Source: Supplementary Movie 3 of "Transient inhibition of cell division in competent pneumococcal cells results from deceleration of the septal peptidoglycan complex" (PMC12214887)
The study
The authors tag division and cell wall synthesis proteins of the pneumococcus with fluorescent proteins and film them at the division site, in ordinary growing cells and in cells made competent for DNA uptake with a peptide (CSP).

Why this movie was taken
It is part of the description of FtsZ, the bacterial tubulin homologue that forms the Z-ring at division sites. Strain R4599 makes FtsZ-mNeonGreen (shown in grey) from its native locus. Cells were in early exponential growth; the legend mentions no CSP. They lie flat, so division planes are perpendicular to the coverslip; the text indicates TIRF imaging, which shows the side near the glass. Cell outlines are not shown. Left: time sequence, one frame every 3 s, clock 0 to 240 s. Middle: average projection of the film, scale bar 1 µm. Right: kymograph (time runs vertically, position horizontally) for the signal marked by the arrowhead; a moving cursor marks the current time. The middle image and the kymograph itself do not change.

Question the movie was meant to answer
How does the FtsZ signal at division sites behave over four minutes?

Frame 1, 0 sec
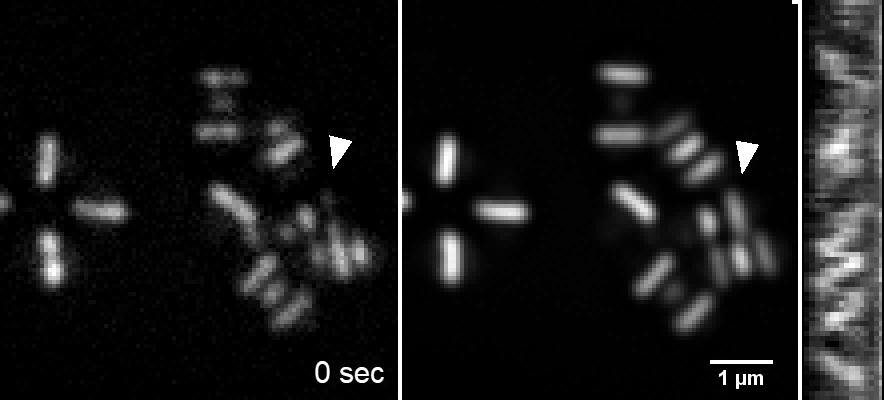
Each pneumococcus divides at midcell, where FtsZ polymerises with GTP into short filaments that membrane anchors such as FtsA hold against the inner membrane. Together they make the Z-ring, the scaffold that recruits the septal and peripheral wall synthesis machinery. In other work on pneumococcus these filaments treadmill at about 30 nm/s in both directions: subunits join one end and leave the other, so a filament travels around the ring while single subunits stay put (PMC6386697). The film asks whether FtsZ at native level behaves this way, and how steadily each site stays occupied.

At the start, most division sites already carry FtsZ, seen as bars up to about 0.8 µm long, the glass-facing arcs of rings crossing the cells. Within single rings FtsZ is uneven, whereas the four-minute average gives smooth bands; this suggests a patchwork of filaments that shifts with time. The band at the arrow's tip (the arrowed site below) holds only faint FtsZ now. The kymograph's slanted streaks, running both ways, point to directional movement, but their pattern is that of the innermost band of the right-hand cluster, not of the arrowed band.

Two pairs of parallel bands enclose a short band of about 0.3-0.4 µm, probably an old ring on a constricting septum between the daughters' new rings. The close-set three-band groups probably show an earlier stage, with nascent rings flanking a septal ring, a pattern known from that same work.

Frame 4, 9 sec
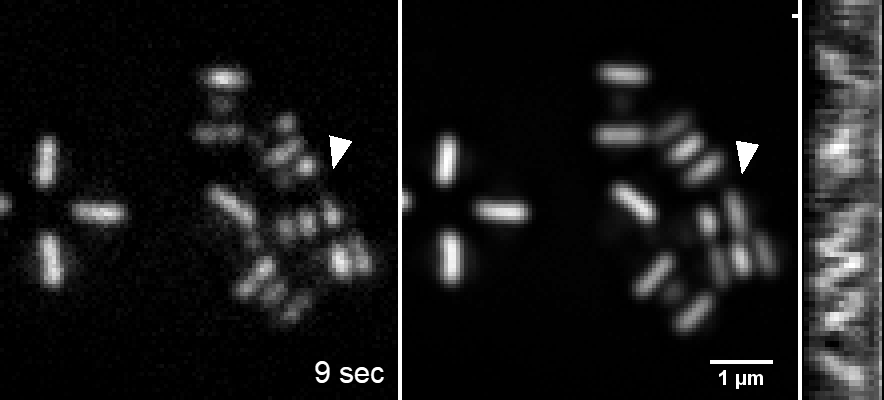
FtsZ is redistributing within rings that stay put, and one ring already shows a directional run. At the first of the three oblique sites, the FtsZ patch shifts at every step away from the upper parallel bands, about 0.2 µm in 9 s (roughly 20 nm/s), in the range reported for treadmilling in pneumococcus. This is probably a filament group travelling along a nascent ring, although uneven growth could mimic so short a run.

At the arrowed site, faint FtsZ brightens frame by frame into a compact patch near mid-arc, but once it is distinct, by 3 s, its centre moves less than 0.1 µm. Filaments have therefore mostly grown, gathered or come round into the TIRF field there.

Nearby, the last of the three oblique sites, almost empty at first, gains a patch toward one end. In the cluster below the arrowed site, one band fades and its neighbour's long bar shortens to a bright patch, so the glass-facing arc is occupied intermittently. The three strongest rings, apart from the others, remain filled and merely even out, probably because they hold more overlapping filaments.

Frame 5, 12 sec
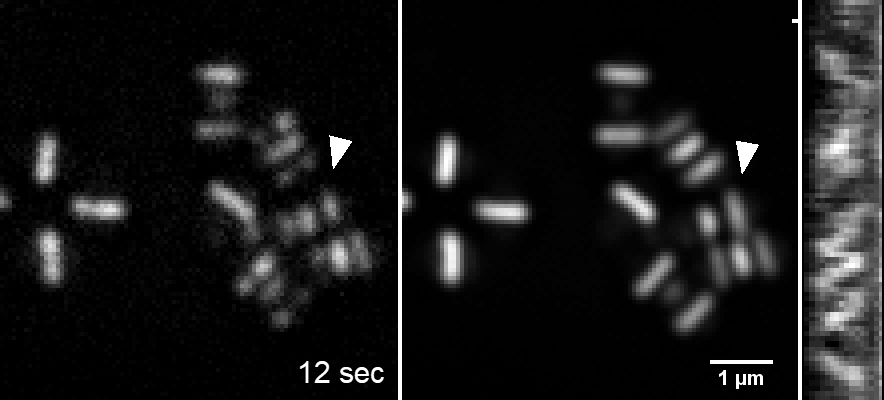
FtsZ occupancy keeps turning over patch by patch, and some of it changes too abruptly to be steady travel. At the last of the three oblique sites, the bright patch gained by 9 s has almost vanished 3 s later, leaving faint polymer at both ends of the arc. At about 30 nm/s a filament would move only 0.1 µm in that time, so the patch probably disassembled, detached or slipped out of the TIRF field at the cell's edge. The lowest oblique band also thins through its middle, keeping a patch at one end, while its larger neighbour opens a gap between two patches. Beside the brightest band of the right-hand cluster, a nearly empty site regains a small patch.

At the first oblique site, polymer still sits toward the far end it ran to, but a second, fainter patch has appeared at the end nearest the parallel bands, so one arc can hold separate filament groups. At the arrowed site, the patch dims slightly and does not advance. The three isolated rings stay filled.

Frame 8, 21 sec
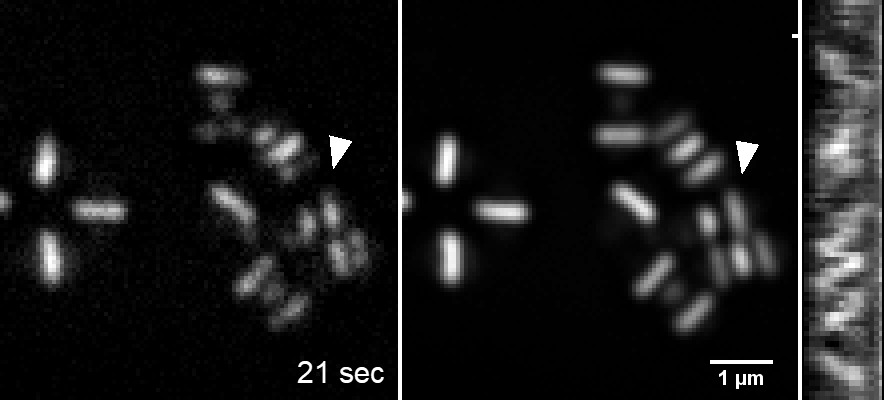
Filaments exchange with dark stretches of ring rather than travel cleanly in this interval. At the first of the three oblique sites, FtsZ is weighted toward the far end at 12 s and toward the end nearest the parallel bands by 18 s, where it stays at 21 s. That is a shift of about 0.4 µm in 6 s, twice the usual treadmilling speed, and the near end already held faint polymer at 12 s and an unequal second focus at 15 s. So one filament group probably grew there while the other faded or left the TIRF field.

The last oblique site refills into a bar by 15 s, then thins again to one end, too fast for slow travel alone; brief assembly or polymer moving in and out of the TIRF field probably contributes. The lowest oblique band closes its gap by 18 s, while the lower of the two upper parallel bands fades to faint patches.

At the arrowed site, FtsZ lengthens into a bar and re-brightens by 21 s, its centre moving only about 0.1 µm. The three isolated rings stay occupied.

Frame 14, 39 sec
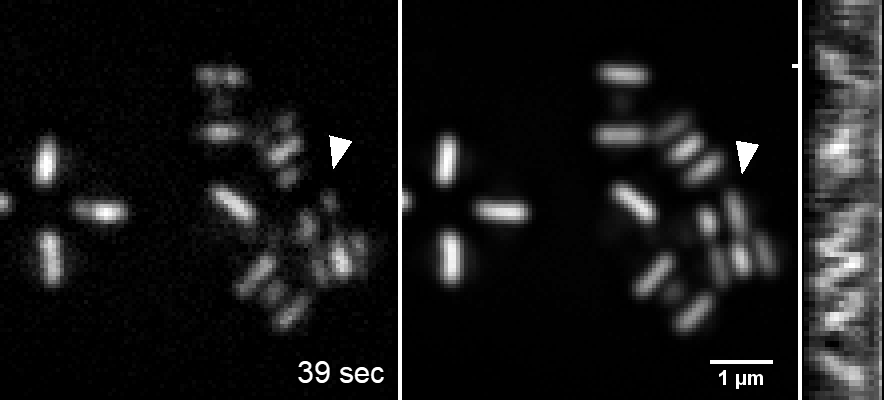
FtsZ now makes clear, slow runs along division planes in several rings. At the first of the three oblique sites, the patch leaves the end nearest the parallel bands and shifts nearly frame by frame to the opposite end, about 0.4 µm in 18 s (20-25 nm/s), the same direction as its first run. The patch dims near the far end, perhaps curving out of the TIRF field or depolymerising.

The innermost right-hand band, nearly empty at 21 s, gains a patch at the end far from the arrowed site by 27-33 s. The patch brightens, then starts toward the arrowed site, reaching past mid-arc by 39 s. This is the first strong streak in the kymograph. In the lower upper band, polymer reappears at 33 s at the end nearest the oblique sites and its weight reaches mid-arc by 39 s, brightening as it goes, so filaments probably both travelled and grew.

The arrowed arc holds a bar until about 30 s, fades, and by 39 s keeps only a faint patch near the arrowhead. The band just below it brightens meanwhile.

The three isolated rings stay occupied but not uniform: one concentrates FtsZ at one end by 39 s, so well-filled rings also reorganise.

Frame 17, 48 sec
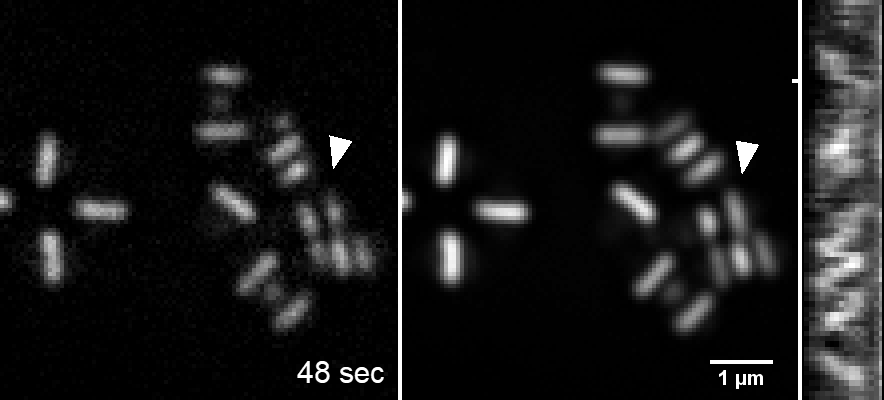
FtsZ completes one steady run while other arcs refill, some within one 3 s step. In the innermost right-hand band, the patch seen past mid-arc at 39 s keeps moving toward the arrowed site and sits near that end by 48 s. Since 33 s it has travelled about 0.3 µm, roughly 20-25 nm/s, as treadmilling would give.

The arrowed site keeps only a faint patch at the arrowhead end until 42 s, then holds a bar along much of its arc at 45 s, which shortens and dims slightly by 48 s. That is too much for one filament moving at 20-40 nm/s, so probably several filaments assembled, attached or entered the TIRF field together.

In the lower upper band, the patch's weight goes on moving away from the oblique sites, about 0.3 µm since 33 s, before polymer fills the whole arc by 48 s. Its partner's two patches dim and are replaced by a more even bar. At the last oblique site, FtsZ brightens and its centre shifts about 0.15 µm toward the arrowhead end; that could be treadmilling or uneven growth.

The brightest band of the right-hand cluster dims as its neighbours gain polymer. The isolated ring that had concentrated FtsZ at one end evens out again, so that imbalance was short-lived.

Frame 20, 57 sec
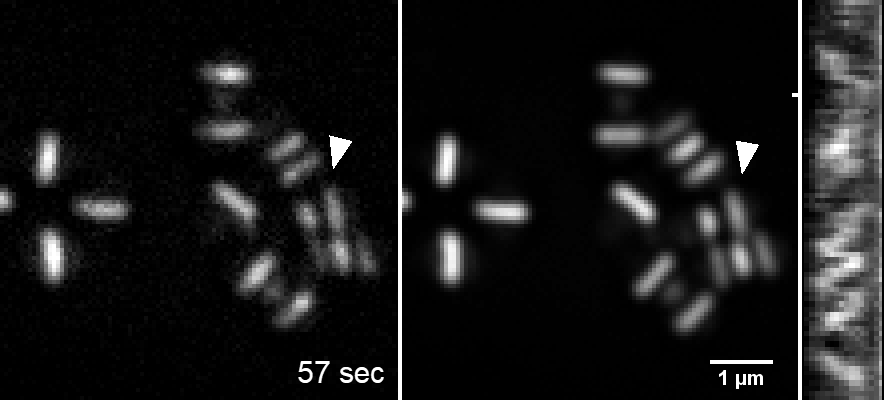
FtsZ keeps turning over within fixed division planes, and this interval is dominated by rapid loss and refilling rather than clean directional runs. The arrowed arc drops to a small patch at the arrowhead end at 51 s, yet carries a bar along most of its roughly 0.7 µm by 54 s and keeps it at 57 s. A single filament at 20-40 nm/s could cover only about 0.1 µm in one step, so several filaments probably assembled, attached or entered the TIRF field together.

The upper parallel band concentrates FtsZ into a strong patch by 51 s, which shifts only about 0.1 µm and then stays. Its partner splits into two foci and is a continuous bar again at 54 s. Because neighbours change in opposite directions, a focus shift cannot explain this.

The first oblique site empties, while the last loses its bright patch, becoming a dimmer bar reweighted toward the other end: replacement fits better than travel. The isolated rings dim or brighten modestly but never empty.

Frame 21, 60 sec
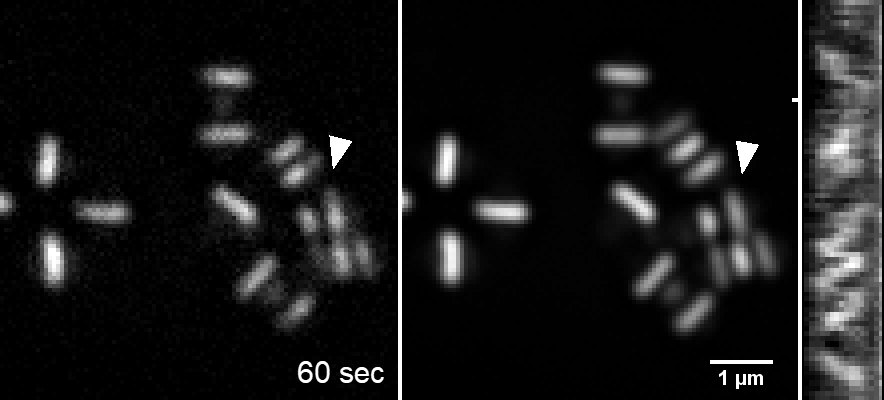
FtsZ is redistributing within rings over this single step, with no site fully emptied. At the arrowed site, the bar condenses into a brighter patch near mid-arc while the arrowhead end keeps only dimmer polymer. Once the small shift shared by all rings is discounted, the patch centre has barely moved, so filaments have probably gathered or grown there rather than travelled far.

At the last oblique site, FtsZ strengthens at the end it already favoured at 57 s and thins at the other. The outermost band of the right-hand cluster changes most: its weight passes from one end to the other, about 0.2 µm in 3 s. That is faster than the 20-40 nm/s runs seen earlier, so one patch fading as another forms or enters the TIRF field fits better than treadmilling of a single filament.

The two lowest oblique bands dim, and the upper parallel bands even out. The isolated rings stay filled.

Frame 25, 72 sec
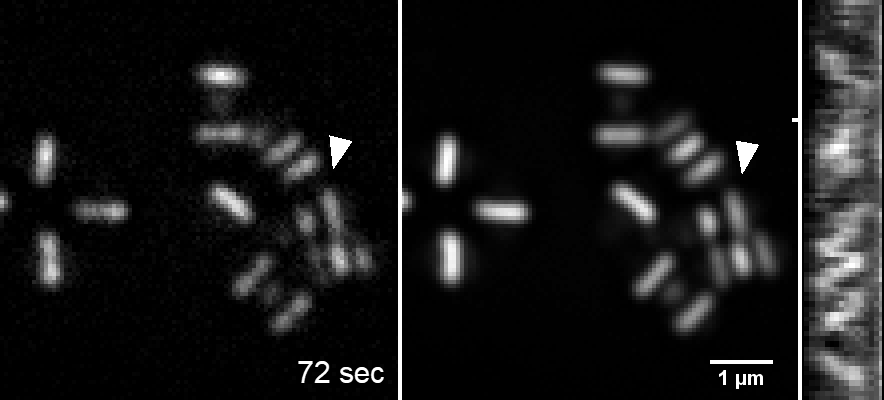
FtsZ is travelling along the last oblique ring in the clearest run of this interval. Its patch, at the end away from the arrowhead at 60 s, moves at every step toward the arrowhead end, about 0.25 µm in 12 s (roughly 20 nm/s), lengthening on the way. Step-by-step motion at this speed fits treadmilling of a filament group.

The upper parallel band instead gains polymer mostly in place. It brightens by about a third between 63 and 69 s while its centre moves only about 0.1 µm, so filaments probably grew, joined or entered the TIRF field. At the first oblique site, faint FtsZ returns from 66 s at the end nearest the parallel bands. The arrowed patch disperses into a dimmer bar.

Well-filled rings are also changing: one isolated ring dims and becomes less compact after 66 s, while another thins at one end as the opposite end persists. Their continuous occupancy therefore probably reflects overlapping dynamic filaments rather than a static ring.

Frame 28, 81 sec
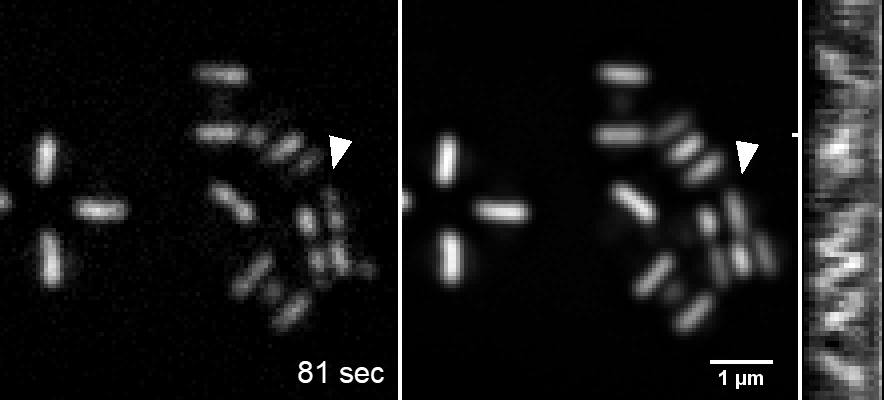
FtsZ is running off the ends of some glass-facing arcs while neighbouring arcs fill. At the last oblique site, the patch that was past mid-arc at 72 s reaches the arrowhead end by 75-78 s and only faint polymer remains there at 81 s. It dims as it goes, so the filaments probably curved out of the TIRF field or depolymerised at the end of a run of about 0.35 µm since 60 s. In the right-hand cluster, the outermost band behaves similarly: its patch moves to the end away from the arrowhead, about 0.1 µm since 72 s, while it fades. The innermost band fills to a compact patch by 78 s.

At the arrowed site, the bar shrinks to a patch at the arrowhead end, then at 81 s polymer strengthens about 0.3 µm further along. Faint polymer was already there, so one filament group probably replaced another.

The upper parallel band dims and evens out, its maximum wandering about 0.15 µm toward one end, which uneven loss could explain. The dimmed isolated ring recovers, supporting continual replacement in well-filled rings.

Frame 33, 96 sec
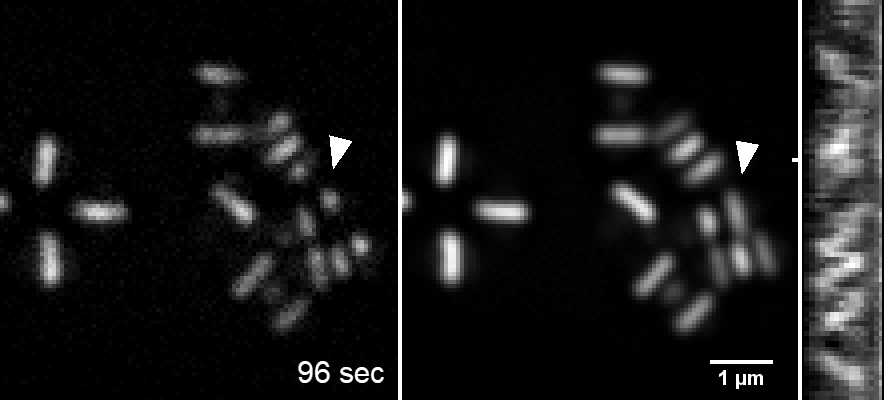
FtsZ filaments now make their cleanest runs so far, in several rings at once. At the arrowed site, the patch that had strengthened partway along the arc moves at nearly every step toward the arrowhead end, about 0.3 µm in 15 s (roughly 20-25 nm/s), and ends as a compact spot. At the first oblique site, polymer travels about 0.4 µm away from the parallel bands at roughly 25-30 nm/s, brightening to a peak at 90 s before dimming near the far end. Filaments probably also grew or joined, then shrank or curved out of the TIRF field.

The last oblique site refills by 87 s, and its patch then shifts about 0.2 µm the opposite way. Such opposed motion rules out stage drift and supports treadmilling within each ring.

Not all turnover is travel: the upper parallel band splits into two foci and fades, its weight switching ends by 96 s. The outermost right-hand patch moves toward the arrowhead end of its arc, through a stretched bar, then abruptly brightens, so filament gathering or recruitment probably contributes. The isolated rings stay filled.

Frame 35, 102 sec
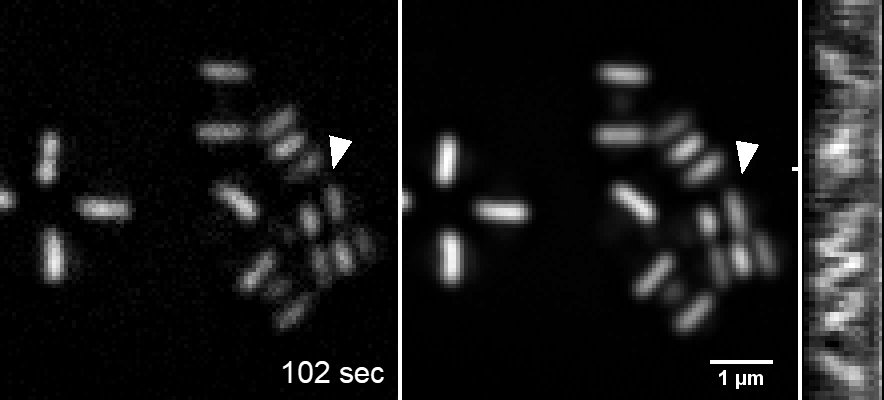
FtsZ is spreading back over arcs that had narrowed to single patches, while a neighbouring ring loses its polymer. At the arrowed site, the compact spot left by the run toward the arrowhead end dims and lengthens, and by 102 s it has become a bar covering much of the arc. Polymer reappears behind the spot, so new filaments probably assembled, attached or came round into the TIRF field. The first oblique arc likewise changes from a patch to a fairly even bar.

The outermost right-hand band loses its bright patch over two steps and is faint by 102 s, so that sudden gain was brief. Its neighbour and the short band beside the arrowed site brighten meanwhile, which argues against a focus shift.

One isolated ring, almost continuous at 96 s, thins in the middle at 99 s and holds two foci at 102 s. Even well-filled rings can thus open local gaps, as expected if they are overlapping, turning-over filaments.

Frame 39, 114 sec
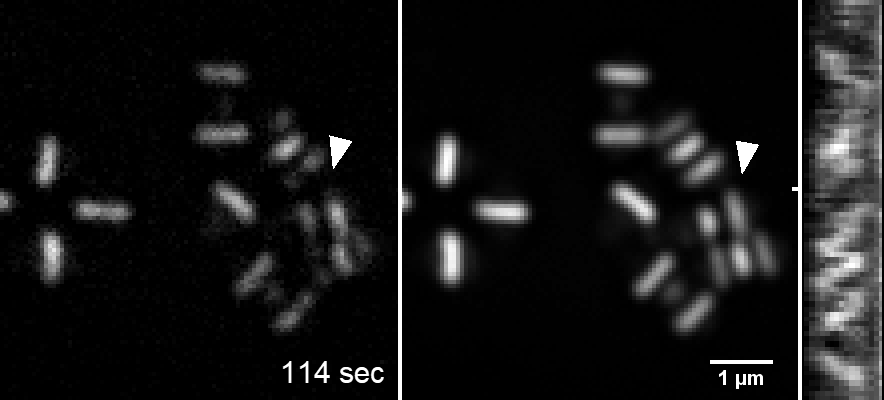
At the arrowed site, FtsZ filaments now make a run in the opposite direction from the one before 96 s. The bar condenses to a compact patch by 105 s, and the polymer's weight then moves away from the arrowhead end, roughly 0.2 µm in 9 s (about 20 nm/s), lengthening and brightening by 114 s. Treadmilling fits the shift, but the brightening means filaments also grew, joined or entered the TIRF field. Runs both ways along this arc suggest that one ring holds filaments of both polarities.

FtsZ is also leaving one site for longer. The short band between the two upper parallel rings, clear at the start, has dimmed progressively and is barely visible by 114 s, while its flanking rings have kept most of their polymer and moved about 0.1 µm further apart. The old ring there is probably closing on a finishing septum.

Other arcs lose polymer. The first oblique site empties from the end nearest the parallel bands, leaving a faint patch at the far end, and the last splits into two foci that change in brightness without travelling. The innermost right-hand band thins to a patch at its far end, then fades. The short band beside the arrowed site dims after 108 s, so these neighbours turn over independently.

The isolated ring's gap from 102 s has largely closed by 108 s.

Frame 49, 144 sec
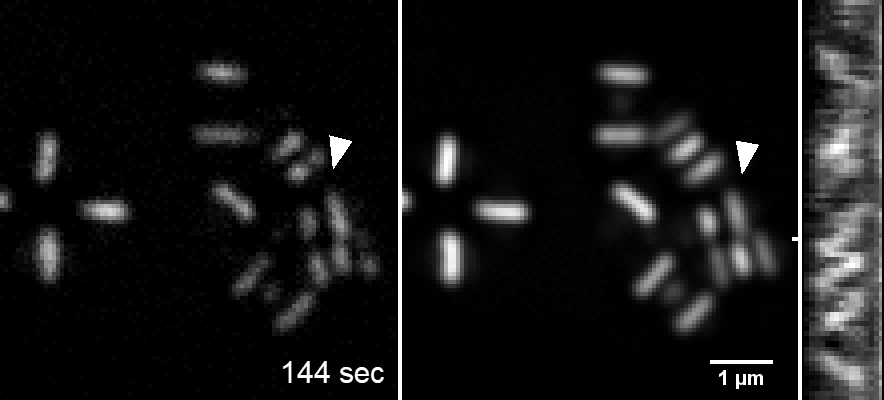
FtsZ filaments keep refilling individual arcs, and several slow runs fit treadmilling, though some are faint. At the arrowed site, the polymer moving away from the arrowhead end continues to the far half by 120 s and dims, while a new patch appears behind it. A bright patch sits nearer the arrowhead by 129 s, and between 138 and 144 s the weight shifts away again along the arc, roughly 0.2 µm (about 30 nm/s). Successive filament groups therefore probably follow one another along this side of the ring.

At the first oblique site, a faint patch travels about 0.4 µm toward the parallel bands between 120 and 135 s (25-30 nm/s), opposite to its earlier runs, then disappears. So this ring too probably holds filaments of both polarities. The innermost right-hand band refills from 123 s and its patch moves away from the arrowed site more slowly, about 0.3 µm by 144 s (roughly 15 nm/s).

The last oblique arc instead gains polymer abruptly by 120 s, holds it to 138 s, then splits into two unequal foci. The lower parallel band fades in place. The short band between the two upper parallel rings is gone by about 120 s and has not returned. The isolated rings fluctuate but stay occupied.

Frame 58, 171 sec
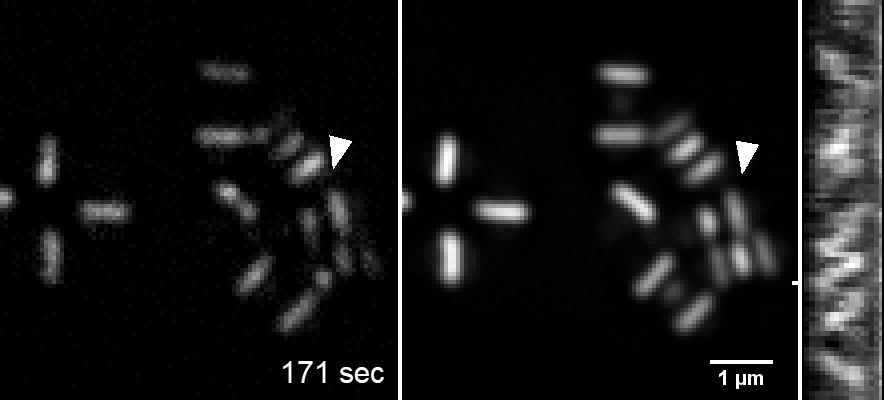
FtsZ filaments make another slow run along one arc while other arcs gather polymer in place. In the innermost right-hand band, FtsZ reaches the far end at 150 s; at 153 s polymer covers most of the arc, and by 156 s the weight is at the near end. That is too fast for travel back, so a new filament group probably formed or arrived there. It then moves away from the arrowed site, about 0.35 µm by 171 s at roughly 25 nm/s, repeating the direction of the run before 150 s.

The last oblique site merges its two foci into a bar by 153 s, strengthens at the arrowhead end by 162 s, then fills into a bright bar. Growth or recruitment fits better than travel alone, especially as the middle oblique site fades meanwhile; FtsZ may be passing from a septal ring to a nascent one. Faint FtsZ returns to the first oblique site by 168 s, at the end nearest the parallel bands.

The arrowed site alternates between patch and bar without a clear run. The short band between the two lowest oblique rings, dimming since the start, is now nearly invisible while its flanking rings remain. The isolated rings stay occupied but dimmer; since the whole field has lost a third to a half of its signal, photobleaching probably contributes.

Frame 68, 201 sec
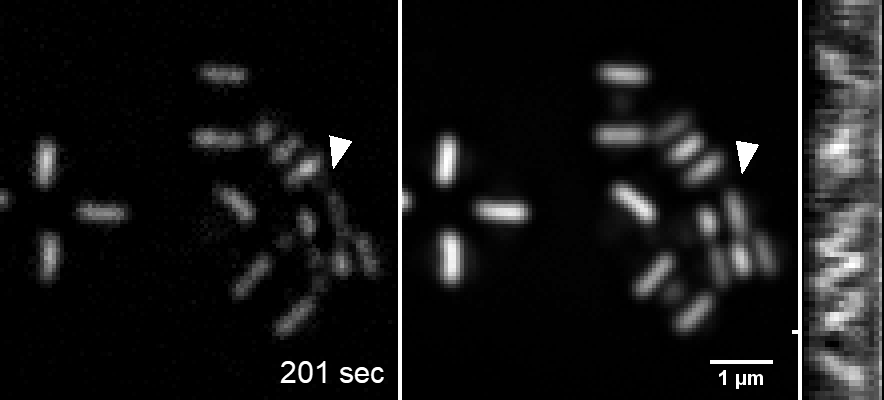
FtsZ filaments make several slow runs that fit treadmilling. In the innermost right-hand band, the patch at the far end fades while another forms nearer the arrowed site by 177-180 s. This one moves away from the arrowed site, about 0.3 µm by 195 s (roughly 20 nm/s), then is nearly gone by 201 s: a third group in the same direction.

At the first oblique site, polymer runs both ways in turn. It first spreads away from the parallel bands, about 0.4 µm to a bright patch at the far part of the arc by 180-183 s (roughly 30 nm/s), and then its weight returns toward them, about 0.3 µm by 201 s (15-20 nm/s). Filaments of both polarities are therefore probably present.

At the arrowed site, the patch moves away from the arrowhead end from 183 s, about 0.25 µm by 198 s (roughly 15 nm/s), dimming as it reaches the far end, and by 201 s only a faint arc is left. It probably curved out of the TIRF field or depolymerised. The outermost right-hand band refills from 177-186 s, so this loss is local.

In the bright ring between the cluster and the isolated rings, FtsZ weight switches ends between 174 and 180 s, too quickly for one slow filament, then evens out. The short band between the two lowest oblique rings is gone. The isolated rings dip, then partly recover, so bleaching alone cannot explain their dimming.

